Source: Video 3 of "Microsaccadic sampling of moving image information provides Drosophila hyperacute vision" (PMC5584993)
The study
The authors use electrophysiology, high-speed imaging, modelling and behaviour to ask how Drosophila R1-R6 photoreceptors sample light in time and space, and what sets the sharpness of fly vision.

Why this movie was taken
It is part of the imaging of photoreceptors inside the intact eye of a living fly (genotype not stated for this movie). The cornea is optically neutralised and the eye lit from behind with deep-red light (740 or 785 nm), which flies barely see. Left: the R1-R7 rhabdomeres (light-sensitive parts of the photoreceptors), seen as bright tips. No fluorescent marker is used. Bright 10 ms blue-green flashes (470 + 535 nm) are given every second. Right: image position from cross-correlation, in µm, against time (0-20 s); blue is horizontal, red is vertical, grey vertical lines mark flashes. Recorded at 500 frames/s; playback is slowed and down-sampled. No scale bar; R1-R6 rhabdomeres average 1.7 µm across.

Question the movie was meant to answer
Does the position of the rhabdomere tips change or stay the same around light flashes, and if it changes, along which axis, how far and with what time course?

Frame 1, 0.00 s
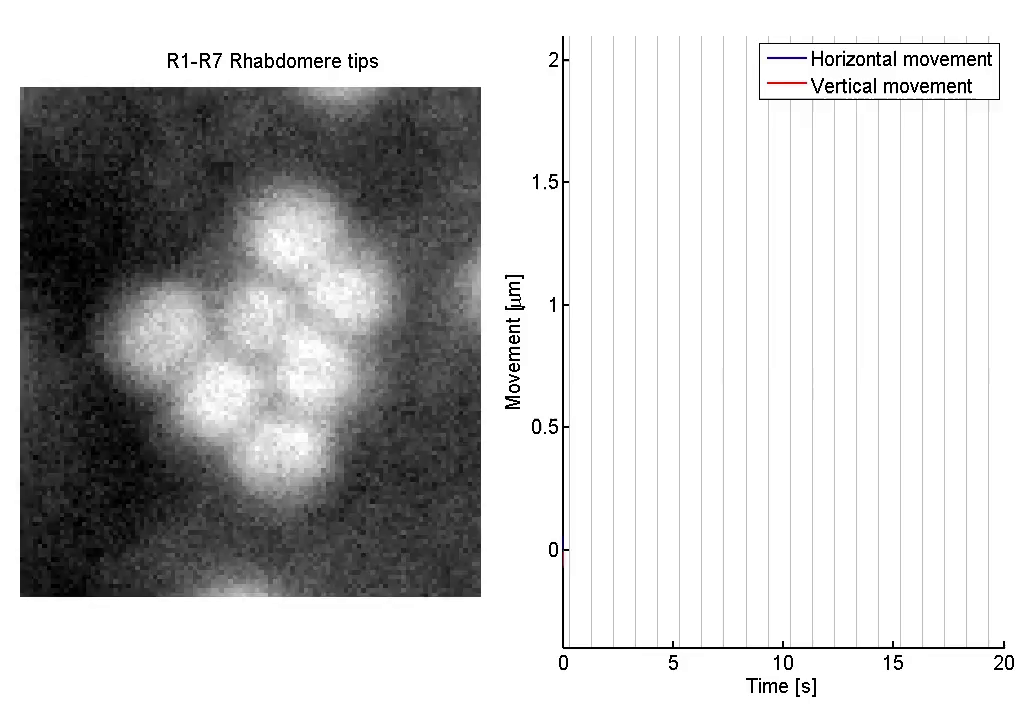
Seven photoreceptors of one ommatidium, the repeating unit of the compound eye, present the outer ends of their rhabdomeres. Six belong to R1-R6, arranged as an asymmetric trapezoid around a smaller central tip that is probably R7; R8 lies deeper, beneath R7. Each rhabdomere is a rod of tightly packed, rhodopsin-filled microvilli that guides light, so the deep-red light from behind emerges at its tip and makes it glow without a label. Parts of neighbouring ommatidia show at the margins.

In vision light runs the other way: the lens focuses it onto the tips, so each tip's position sets where that cell looks. From other work, photoactivated rhodopsin acts through Gq to switch on phospholipase C, which cleaves PIP2 in the microvillar membrane; TRP and TRPL channels then open. In isolated fly photoreceptors this cascade also makes the cells contract, possibly as PIP2 loss shrinks the membrane. The flashes test whether activation shifts the tips in the living eye.

The photoreceptors are now at their pre-flash baseline. The first flash is marked about 0.3 s ahead, all seven tips are distinct, and the position traces have barely begun near zero. The red light should excite rhodopsin only weakly, leaving the cells responsive.

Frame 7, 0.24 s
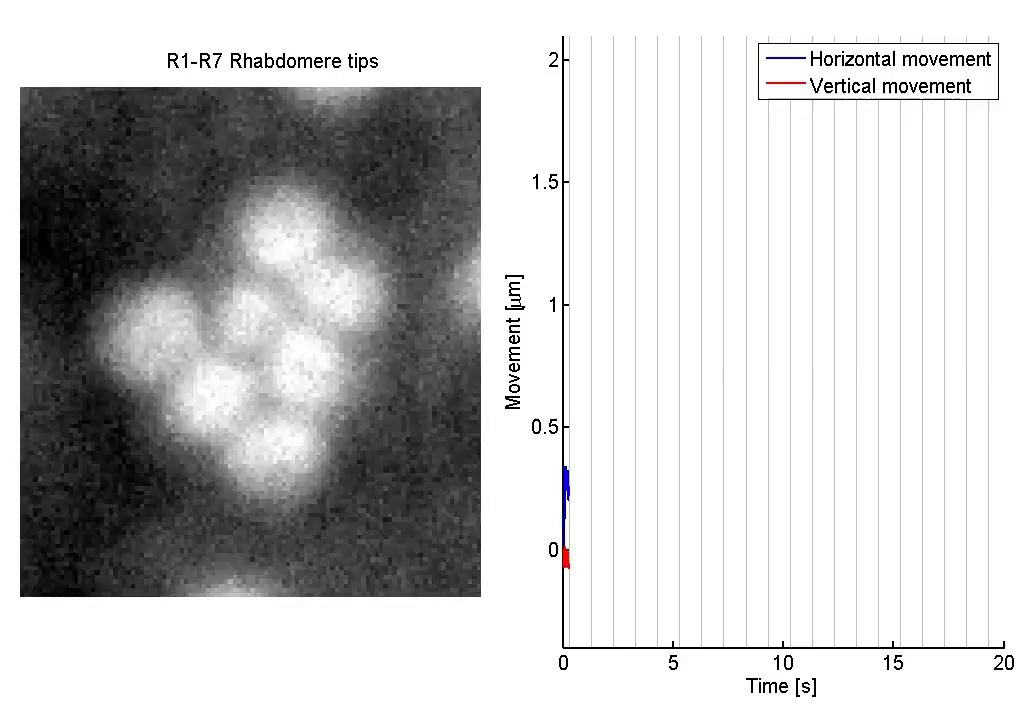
The photoreceptors shift together before the first flash, so this movement cannot be a response to it. All seven tips move sideways while their trapezoid keeps its form. The horizontal trace climbs to about 0.33 µm by 0.12 s, then eases back to roughly 0.2-0.25 µm, while the vertical trace stays within about 0.1 µm of zero. The peak is about a fifth of a rhabdomere's width.

Tips of the neighbouring ommatidia above and below shift the same way, which argues for a movement of the whole retina or eye rather than contraction in one ommatidium. In flies, small muscles attached to the retina can move it, so a spontaneous twitch is possible; a body movement or slip in the preparation could look the same.

The earlier note's pre-flash baseline is therefore not still: a flash effect must recur with the flashes and stand out from such motion.

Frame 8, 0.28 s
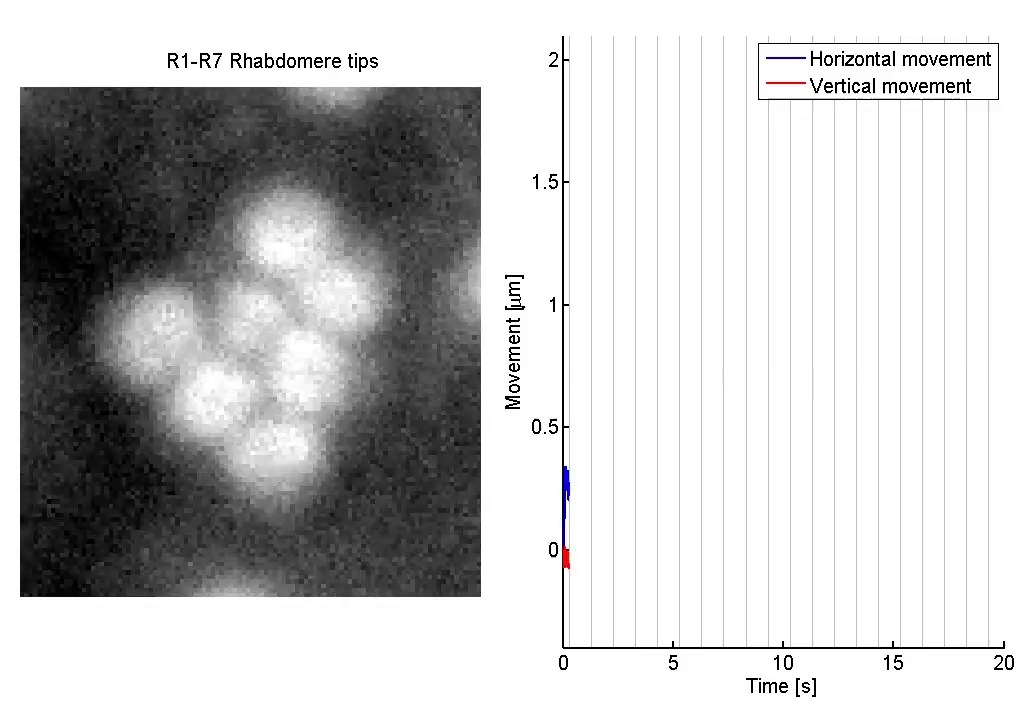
The photoreceptors hold the position they reached after the pre-flash movement. All seven tips keep their trapezoid, with only slight offsets no larger than the earlier jitter. The horizontal trace remains at roughly 0.2-0.3 µm and the vertical trace just below zero. The retina has therefore not returned to its starting position, and any flash response will begin from this offset.

The traces now end almost at the first flash marker, so the cells are either just about to absorb the flash or have only begun to. A lack of movement here does not count against a light-driven contraction. From other work, rhodopsin, Gq and phospholipase C need several milliseconds to produce a measurable electrical or mechanical response, and the movement peaks later still. The next tens to hundreds of milliseconds are the real test.

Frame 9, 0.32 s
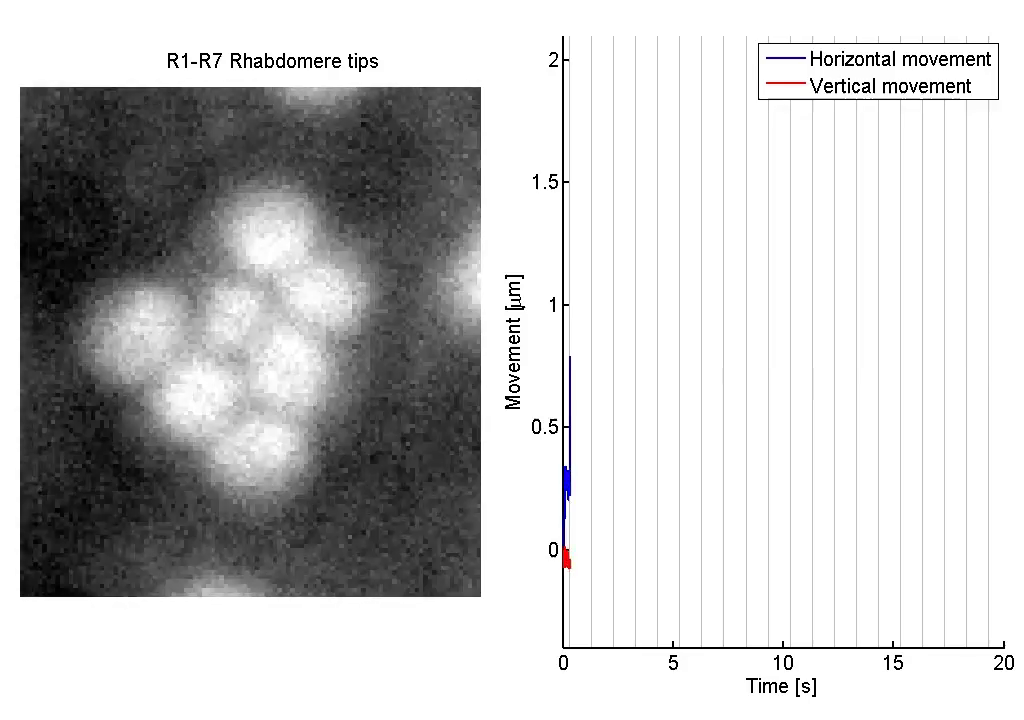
The photoreceptors make a fast sideways jump at the first flash, the first movement here that fits a light response. All seven tips shift together within about 40 ms: the horizontal trace leaps from roughly 0.22 to 0.79 µm, about a third of a rhabdomere's width, while the vertical trace stays just below zero. This exceeds the pre-flash shift and is well beyond the jitter.

The speed suits phototransduction, so microvilli are probably contracting as phospholipase C cleaves PIP2. The trapezoid keeps its form and the central tip travels with the rest. R7 normally carries UV-sensitive rhodopsin, poorly driven by blue-green light, so R1-R6 may be pulling it along.

Neighbouring ommatidia shift the same way. Unlike the earlier note's reasoning about a single ommatidium, this does not argue against contraction if the flash reached them too. A retinal muscle twitch remains possible; repetition at later flashes will help decide.

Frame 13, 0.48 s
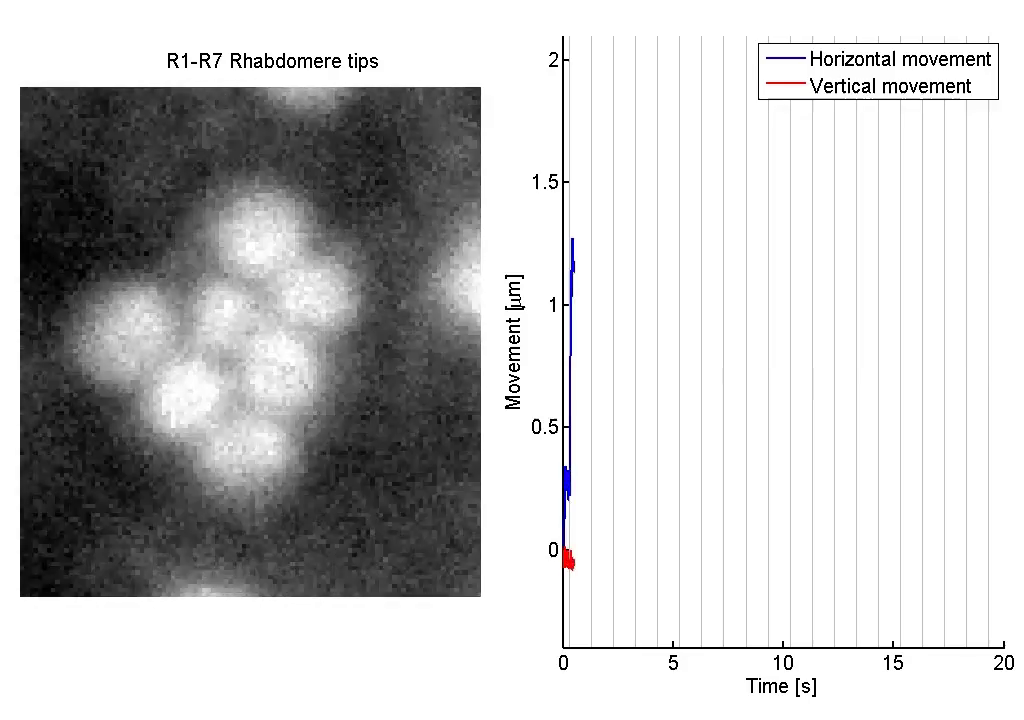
The photoreceptors complete most of their first flash response and reach a plateau, well after the 10 ms flash has ended. The horizontal trace climbs from 0.79 to 1.11 µm in the first 40 ms, then slows and peaks near 1.27 µm about 150 ms after the flash marker. That is roughly 1 µm beyond the pre-flash position, or about 60% of a rhabdomere's width. The vertical trace stays just below zero, so the response runs along one axis.

A fast start, slowing and late peak fit a cascade that outlasts its stimulus: active phospholipase C probably keeps depleting PIP2 until shut-off and elastic resistance balance the contraction. The trapezoid still moves as a unit, as do the neighbouring ommatidia, so a retinal muscle is not excluded.

Because each tip lies behind the lens, this shift should swing every cell's line of sight the opposite way. The final dip to about 1.15 µm may begin recovery, but it is close to the jitter.

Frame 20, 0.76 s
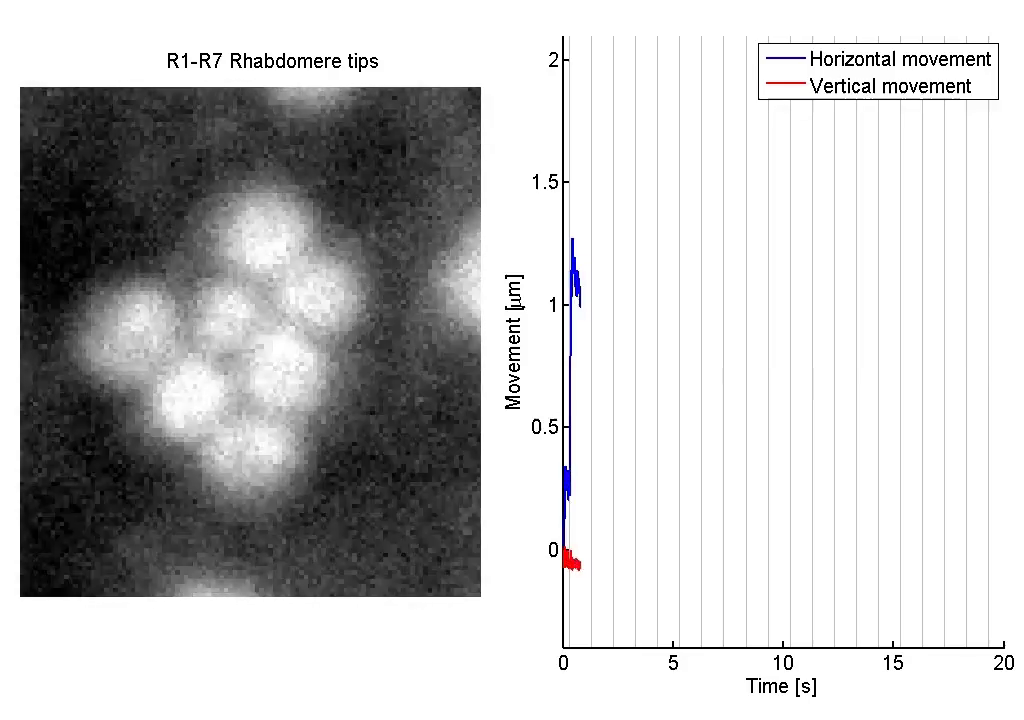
The photoreceptors are drifting slowly back toward their pre-flash position, so the dip in the last note was probably the start of recovery. The horizontal trace falls unevenly from about 1.15 to 1.0 µm, roughly a quarter of the flash-driven excursion from its 1.27 µm peak, while the vertical trace stays just below zero. The trapezoid keeps its form as all seven tips ease back along the axis they moved out on.

The response is strongly asymmetric: most of the outward movement took tens of milliseconds, but about 0.45 s after the flash the tips are still some 0.8 µm displaced. If PIP2 loss drives the contraction, refilling the lipid is probably too slow to explain even this partial return: after heavy depletion in living fly eyes, PIP2 recovers with a half-time of about 40 s (PMC4712823). The early part more likely reflects viscous, elastic recoil as phospholipase C shuts off, or slow muscle relaxation, while the part that persists could still wait on lipid recovery. At this pace, recovery may be incomplete when the next flash arrives.

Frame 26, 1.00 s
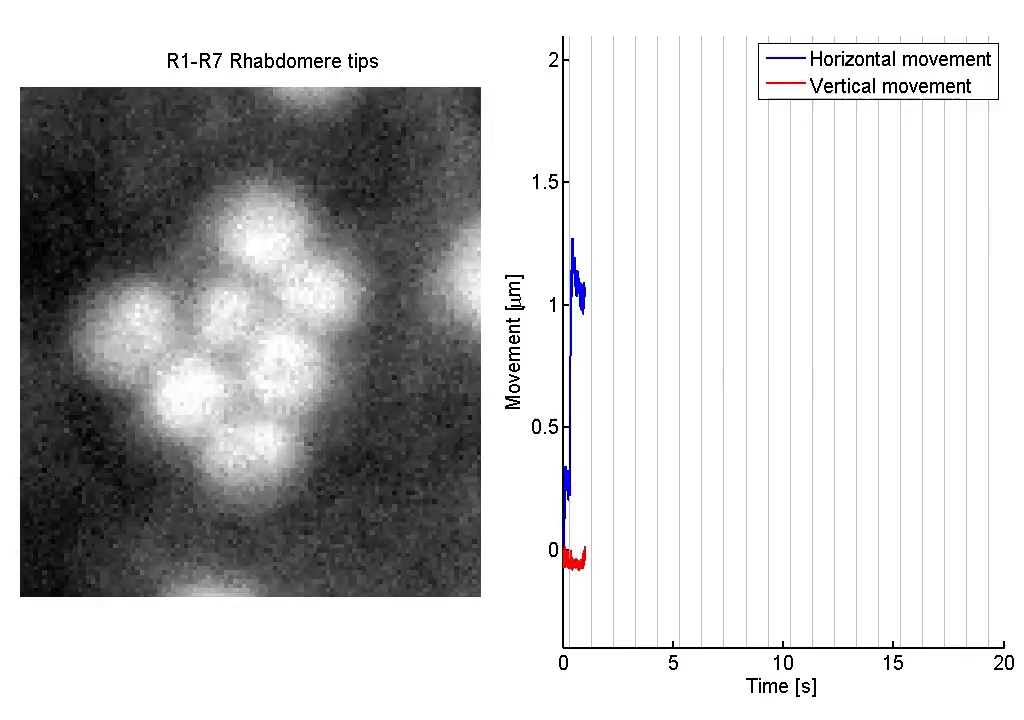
The photoreceptors stay displaced, and their return has largely stalled. The horizontal trace dips to about 0.96 µm, then fluctuates between roughly 1.0 and 1.08 µm. About 0.7 s after the flash, the seven tips still sit some 0.8 µm from their pre-flash position, with the trapezoid intact. The vertical trace edges up by about 0.06 µm to near zero, which is within the earlier jitter.

This weakens the last note's picture of a steady drift back: the early loss may have been a partial relaxation, with most of the shift persisting. Slow PIP2 resynthesis could keep the microvilli contracted, and in isolated photoreceptors recovery from bright flashes can take seconds. But a stall also suits a lasting change in retinal muscle tone or a slip of the eye that coincided with the flash. If so, the true light-driven part could be much smaller than 1 µm. The next flash, about 0.3 s away, will start from this offset and help separate the two.

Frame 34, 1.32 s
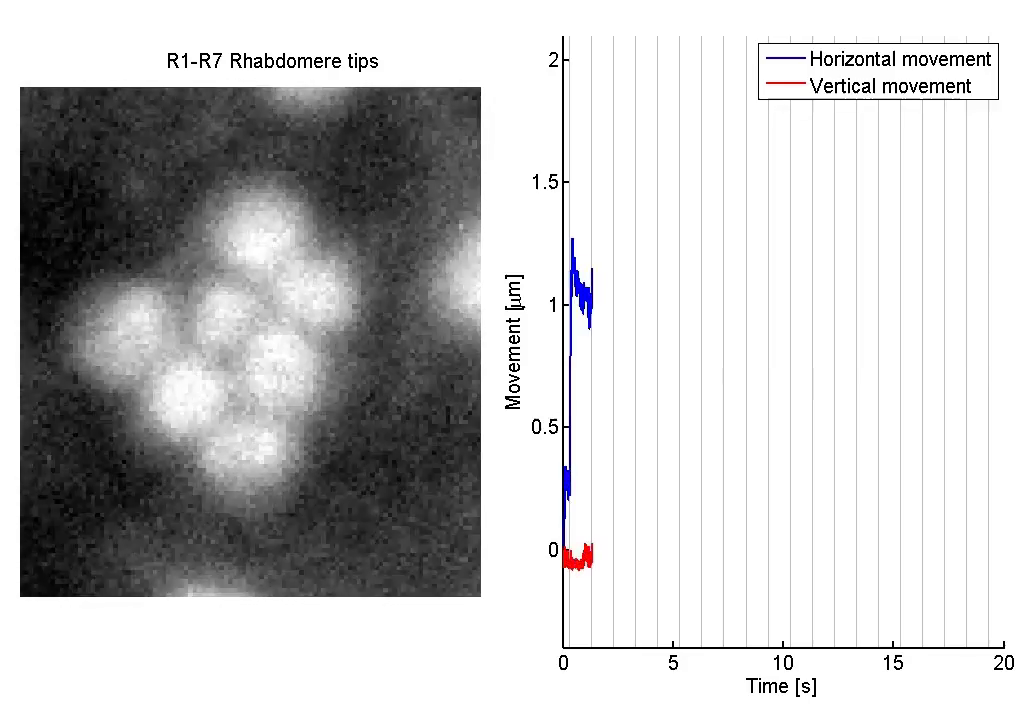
The photoreceptors jump the same way again at the second flash, so the movement now recurs with light, as a real flash response should. Just before it, the tips wander back slightly, with the horizontal trace dipping to about 0.9 µm and returning to around 1.0 µm. It then shoots up to about 1.15 µm within roughly 40 ms of the flash marker. The trapezoid stays intact, and the vertical trace's small rise to just above zero remains within its jitter.

This first repeat favours a light-triggered contraction over a coincidental slip, although a flash-evoked muscle twitch would repeat too. The early step is only about 0.15 µm, against nearly 0.6 µm after the first flash. PIP2 that is still depleted, or light adaptation, could weaken the second contraction; alternatively, the first jump included a one-off retinal or eye shift, which would also explain the lasting offset. This response may still be rising, so its full size is not yet known.

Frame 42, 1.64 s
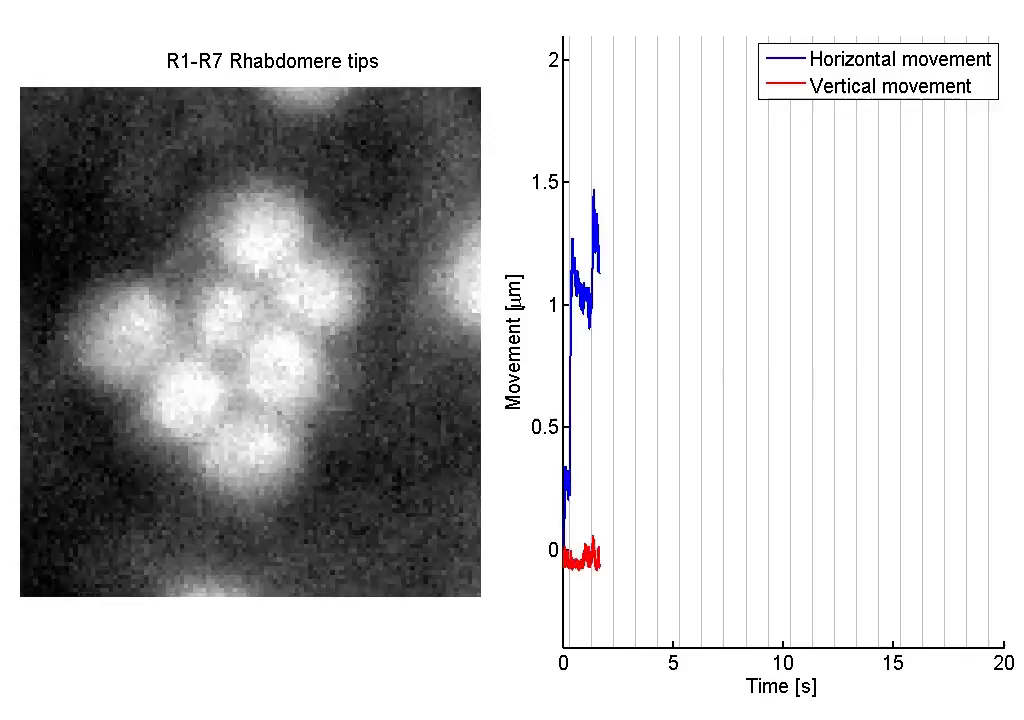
The photoreceptors complete a second flash response and are already relaxing, so the light-linked movement is brief as well as repeatable. All seven tips move together: the horizontal trace climbs to about 1.43 µm within the next 40 ms and peaks near 1.47 µm, roughly 0.45 µm beyond the pre-flash level. The last note's 0.15 µm step was therefore only its early phase. The vertical trace blips up and returns, by about 0.1 µm at most.

The horizontal trace then falls unevenly to about 1.2 µm by some 0.35 s after the flash, with a momentary trough at 1.13 µm. That undoes a little over half of this excursion, whereas the first response had lost only about a quarter at a similar delay. Slow PIP2 resynthesis alone fits this poorly. Light adaptation could speed recovery, since calcium entering through TRP channels helps restrain phospholipase C (PMC4712823). More simply, the first jump may have combined a transient contraction with a lasting retinal or eye shift.

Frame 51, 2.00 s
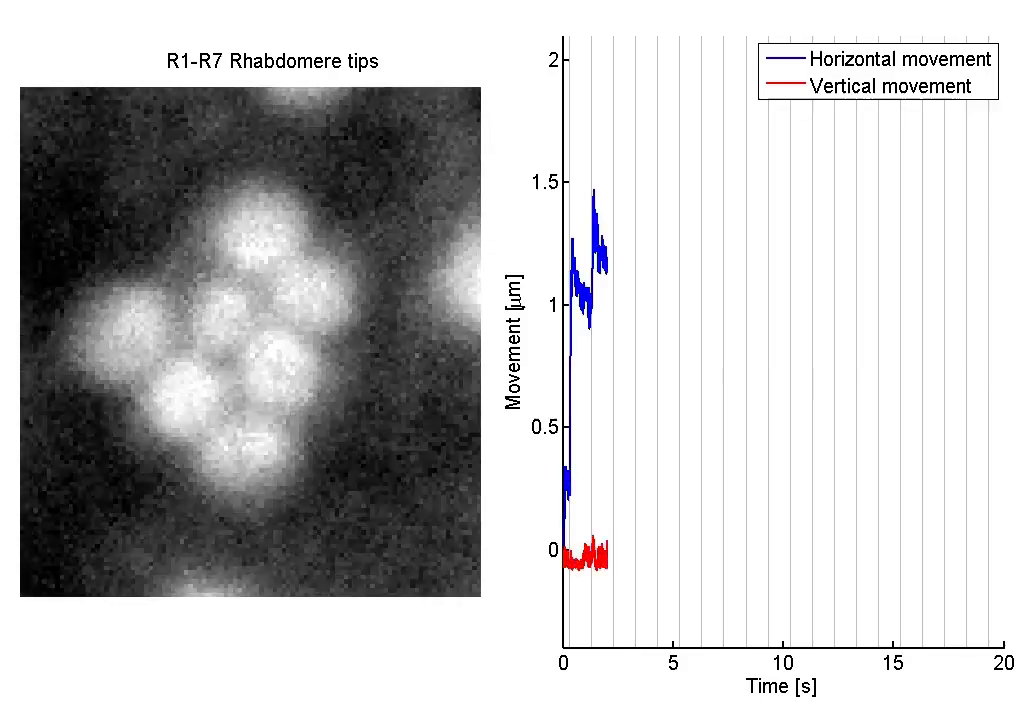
The photoreceptors stop relaxing and hold a new, further displaced position, as they did after the first flash. The horizontal trace rebounds from its 1.13 µm trough to nearly 1.3 µm, then fluctuates around 1.15-1.25 µm until about 0.7 s after the second flash. The trapezoid stays intact, and the vertical trace only jitters around zero.

In absolute terms the tips relaxed by about 0.25 µm after both flashes, which weakens the idea that light adaptation sped up recovery. It fits a similar reversible part each time, perhaps microvilli re-expanding, plus a lasting part that was much larger at the first flash.

The remaining 0.2 µm or so could be contraction building up because PIP2 is not fully restored within a second, or slow retinal or eye drift. Whether this baseline keeps climbing with later flashes will help distinguish them.

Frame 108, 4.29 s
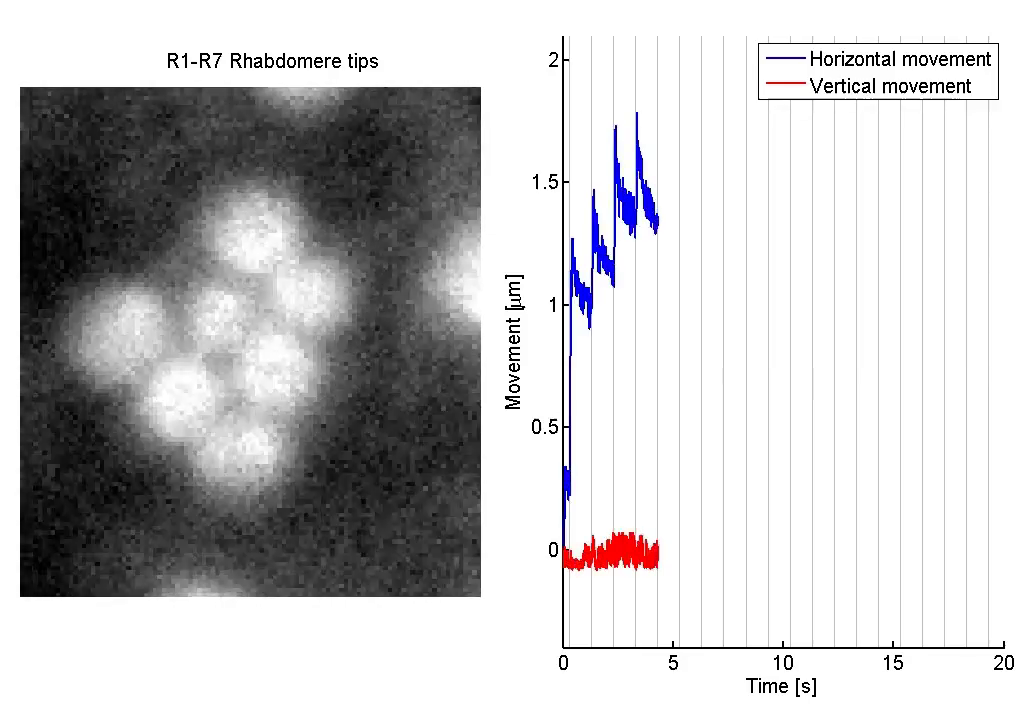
The photoreceptors answer the third and fourth flashes with the same one-directional jump followed by slower relaxation, so the movement now looks reliably light-triggered. The horizontal trace rises from about 1.15 to 1.73 µm, settles near 1.37 µm, then rises to about 1.78 µm and returns to the same level. The excursions, about 0.57 and 0.41 µm, bracket the second (about 0.47 µm), so the response is not yet clearly fading as it would if PIP2 were running out. The fourth peaks within about 0.1 s of its marker. The vertical trace jitters more but shows no clear flash-locked response.

The resting position steps up by about 0.2 µm across the third flash but hardly at all across the fourth. Steady drift fits poorly, because the tips relax backward between flashes. Contraction and relaxation may be nearing balance at one flash per second, though a retinal or eye offset that is settling could look similar. The intact trapezoid moving as a unit still cannot separate microvillar contraction from flash-evoked muscle activity.

